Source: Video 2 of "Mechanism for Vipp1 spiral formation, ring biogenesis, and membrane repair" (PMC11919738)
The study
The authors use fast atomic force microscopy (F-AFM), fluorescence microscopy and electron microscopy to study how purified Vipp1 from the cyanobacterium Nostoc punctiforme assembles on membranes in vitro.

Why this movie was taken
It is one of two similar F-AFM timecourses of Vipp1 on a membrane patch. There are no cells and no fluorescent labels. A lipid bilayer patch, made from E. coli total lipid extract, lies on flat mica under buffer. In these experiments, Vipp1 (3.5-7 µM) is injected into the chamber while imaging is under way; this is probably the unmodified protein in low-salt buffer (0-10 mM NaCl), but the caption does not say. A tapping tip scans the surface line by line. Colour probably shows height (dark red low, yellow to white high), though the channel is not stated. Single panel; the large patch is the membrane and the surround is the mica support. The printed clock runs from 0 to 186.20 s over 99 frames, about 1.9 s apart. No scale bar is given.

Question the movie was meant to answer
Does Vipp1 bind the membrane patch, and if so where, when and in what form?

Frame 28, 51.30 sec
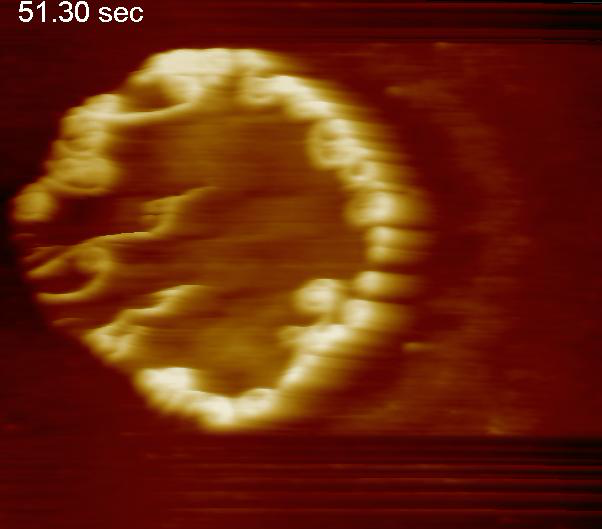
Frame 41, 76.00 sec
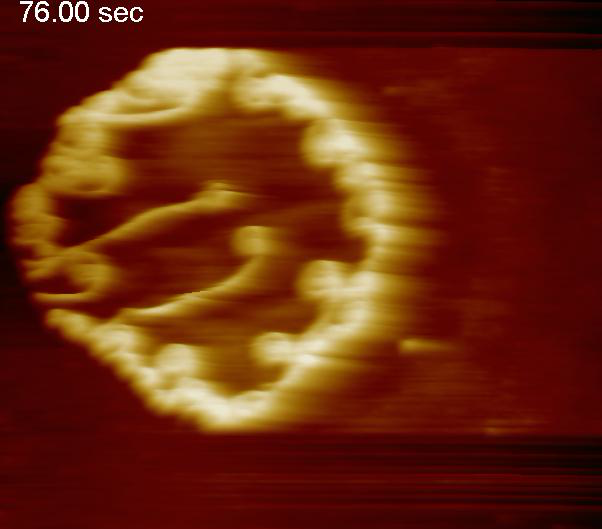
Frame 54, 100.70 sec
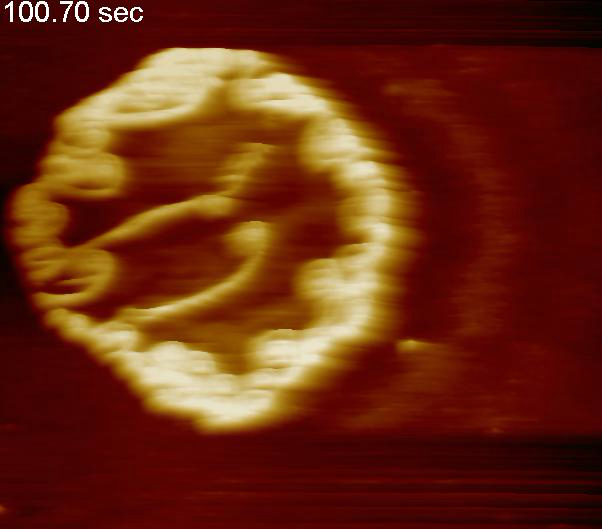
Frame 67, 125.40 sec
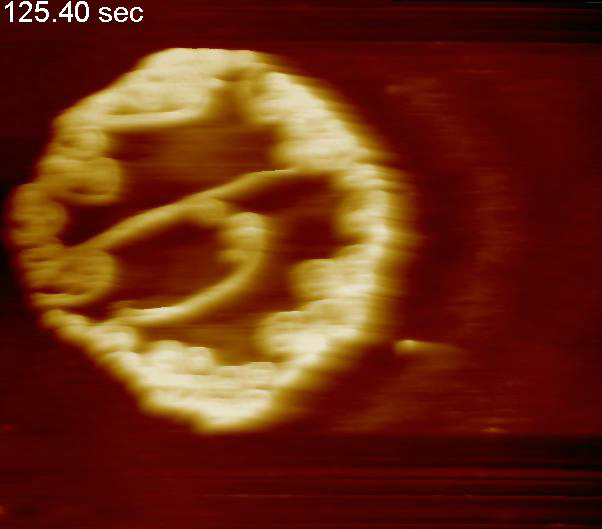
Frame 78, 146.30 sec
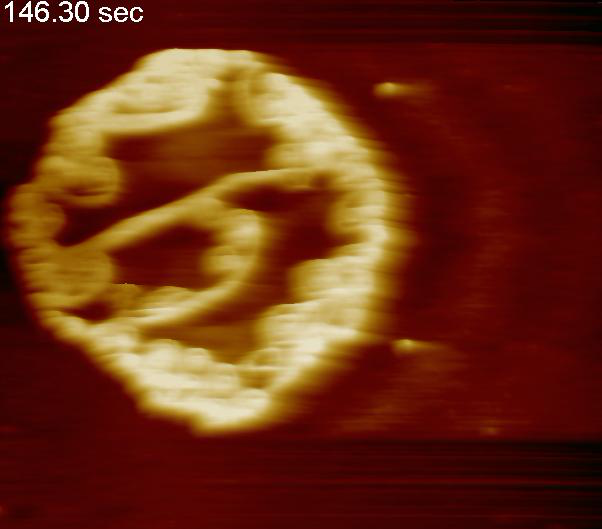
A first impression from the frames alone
New strands share a ragged, mobile stage before becoming smooth and fixed. Seen: the first filaments (about 42-57 s), the bridge strand (84-110 s), the second lobe (129-137 s) and the inner hook (146-159.60 s) all start as broken, line-to-line displaced fragments and later become smooth in place. The hook touched the left rim assembly in one scan, then ended as a link to the lower filament's lobe. Inference: assembly may have two kinetic steps, a weakly held flexible polymer that searches, then locking by lipid contact, a second strand or anchoring at both ends. Ragged stages seem to end near contact or thickening, which might separate these causes.

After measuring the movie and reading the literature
Young Vipp1 strands wobble, then suddenly hold still
In three strands followed closely, newly grown strands of the membrane protein Vipp1 shifted between passes of the scanning tip and then settled within a few scans, at about the time each first reached a steady apparent height; what holds them is unknown, and the tip itself may move them.

Vipp1 coats a membrane patch by growing strands inward from its edge. The first reader saw interior strands start as broken, shifting fragments and then become smooth. Tracing confirms this in three of the five strands named. The lower left strand moved 5-9 px between scans and was rough by up to 2.6 px, then fell to 0.44 px at frame 30. The upper left strand settled by frame 31 and the bridge at frame 56, while the rim was far stiller. The second lobe shows no excess, and the hook overlaps a change in imaging.

What stills them cannot be tested fully here: there is no retrace, force series, paused scan or mutant. Far-end contact is not the general answer. It coincides with stilling in the bridge only; the two left strands settled with their far ends free. I first concluded that thickening was not needed either, but a jitter-independent height check went against that. In all three strands the apparent height climbed while ragged and reached its first plateau within about two frames of stilling. Only a second brightening, from about frame 50-55, comes later. So completion of the filament, or a second protofilament too fine to resolve, may be the lock; so may firmer lipid contact. It is also possible that a moving strand merely looks lower.

The behaviour repeats in both other AFM movies. Video 1 shows zigzag fronts with smooth trunks behind. Video 3 adds a warning: a closed ring is whole in one scan and torn in the next before it settles. Raggedness therefore marks loosely held protein, not only new protein.

The tip is the main worry. Ragged stages last roughly 5-12 frames in all three movies although frame times span more than sixfold, and tips are known to disturb weak binding. The samples were not matched, so this is a lead. Free wobbling and dragging cannot be told apart.

The paper shows jagged young strands in Fig. 2c, Fig. 3a and Extended Data Fig. 1, unremarked in the passages read. Loosely tethered FtsZ that becomes straight, thick and stable is the nearest precedent opened. What is left as new is the second-scale stilling of Vipp1, in three strands of one patch with like behaviour in two more movies: a new case of a known kind.

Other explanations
1. Tip-driven motion as a substantial contributor: about 50%, not exclusive with the best reading. For: free ends finish in abrupt flat tops on one side; abrupt upper edges outnumber lower ones in the youngest pixels of all 3 movies (0.072 against 0.023 here), but older pixels and strand geometry show some of this too; ragged stages last about 5-12 frames in 3 of 3 movies although frame time spans 1.44-9.3 s. Against: samples and growth rates unmatched; successive frame offsets show no up/down alternation.
2. Filament completion or early thickening as the lock: about 45%. For: height plateau coincides with stilling in 3 of 3. Against: lower strand still rough (2.0-2.6 px) at f28-29 when already near full height; cause and effect not separable.
3. Lipid contact or stiffening without added material: about 30%. Not tested; the coincident height gain weakens it.
4. Far-end contact as the general lock: about 10%; fits 1 of 3 strands.
5. Loose holding rather than newness: about 60%, compatible with the best reading. Video 3's closed top-left ring is whole in f1, f3, f7 and torn in f2, f6, f8 (box mobility 0.43-0.85 to f9, then about 0.1-0.2). The neighbouring ring stays at 0.01-0.03 apart from about f3-5, when the image was disturbed.
6. Pure scan noise or feedback: about 5%. The rim in the same frames is much stiller and the effect shows in the phase channel.

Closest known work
PMC6566678 (opened), nearest: FtsZ tethered loosely to a bilayer forms flexible, curved, unstable filaments that later become straight, thicker, stable bundles, read as lateral contacts locking the monomers. Same: loose-to-fixed sequence with added thickness, on a membrane, by AFM. Differs: another protein, GTP and an artificial tether. Left as new: Vipp1, second-scale stilling strand by strand, without far-end contact in 2 of 3.
PMC11919738 (source, opened): same movies and stills, stage not named in passages read.
PMC9023468 (opened): Snf7, an ESCRT-III relative; individual assemblies diffuse on the bilayer at low coverage; no strand-by-strand stilling in passages read.
PMC7545167 (opened): septins, diffusion-driven assembly and pairing, size-dependent mobility; mostly on mica.
PMC7914567 (opened): FtsZ HS-AFM; new filament grows along an old one; filaments mostly straight.
PMC7496922 (opened): the HS-AFM tip disrupts weakly held protein; supports the tip rival.
PMC7577978 (opened): IM30 (Vipp1) carpets by AFM after incubation, no strand dynamics.
PMC11919686 (abstract only): helix alpha-0 essential for Vipp1 membrane binding.

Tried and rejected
- 'Stilling precedes thickening': my first reading, narrowed after a check. Only the second brightening comes later; an early height gain coincides with stilling in 3 of 3 strands.
- Alternating slow-scan direction as cause of doubled strands: offsets about 0.1 px, no alternation here (correlation 0.28).
- Whole-image drift: about 0.1-0.2 px per frame, far below strand movement.
- Box raggedness ratio for near-horizontal strands: failed to detect the visible change in the lower shaft; replaced by ridge tracing.
- Edge-direction test for tip drag: confounded by where strands are anchored.
- Frames-not-seconds scaling: a lead only; samples unmatched.
- Late lower-shaft traces (after about f75) jump to neighbouring material and were not used.
- The 2015 Snf7 HS-AFM paper was not in the open collection.

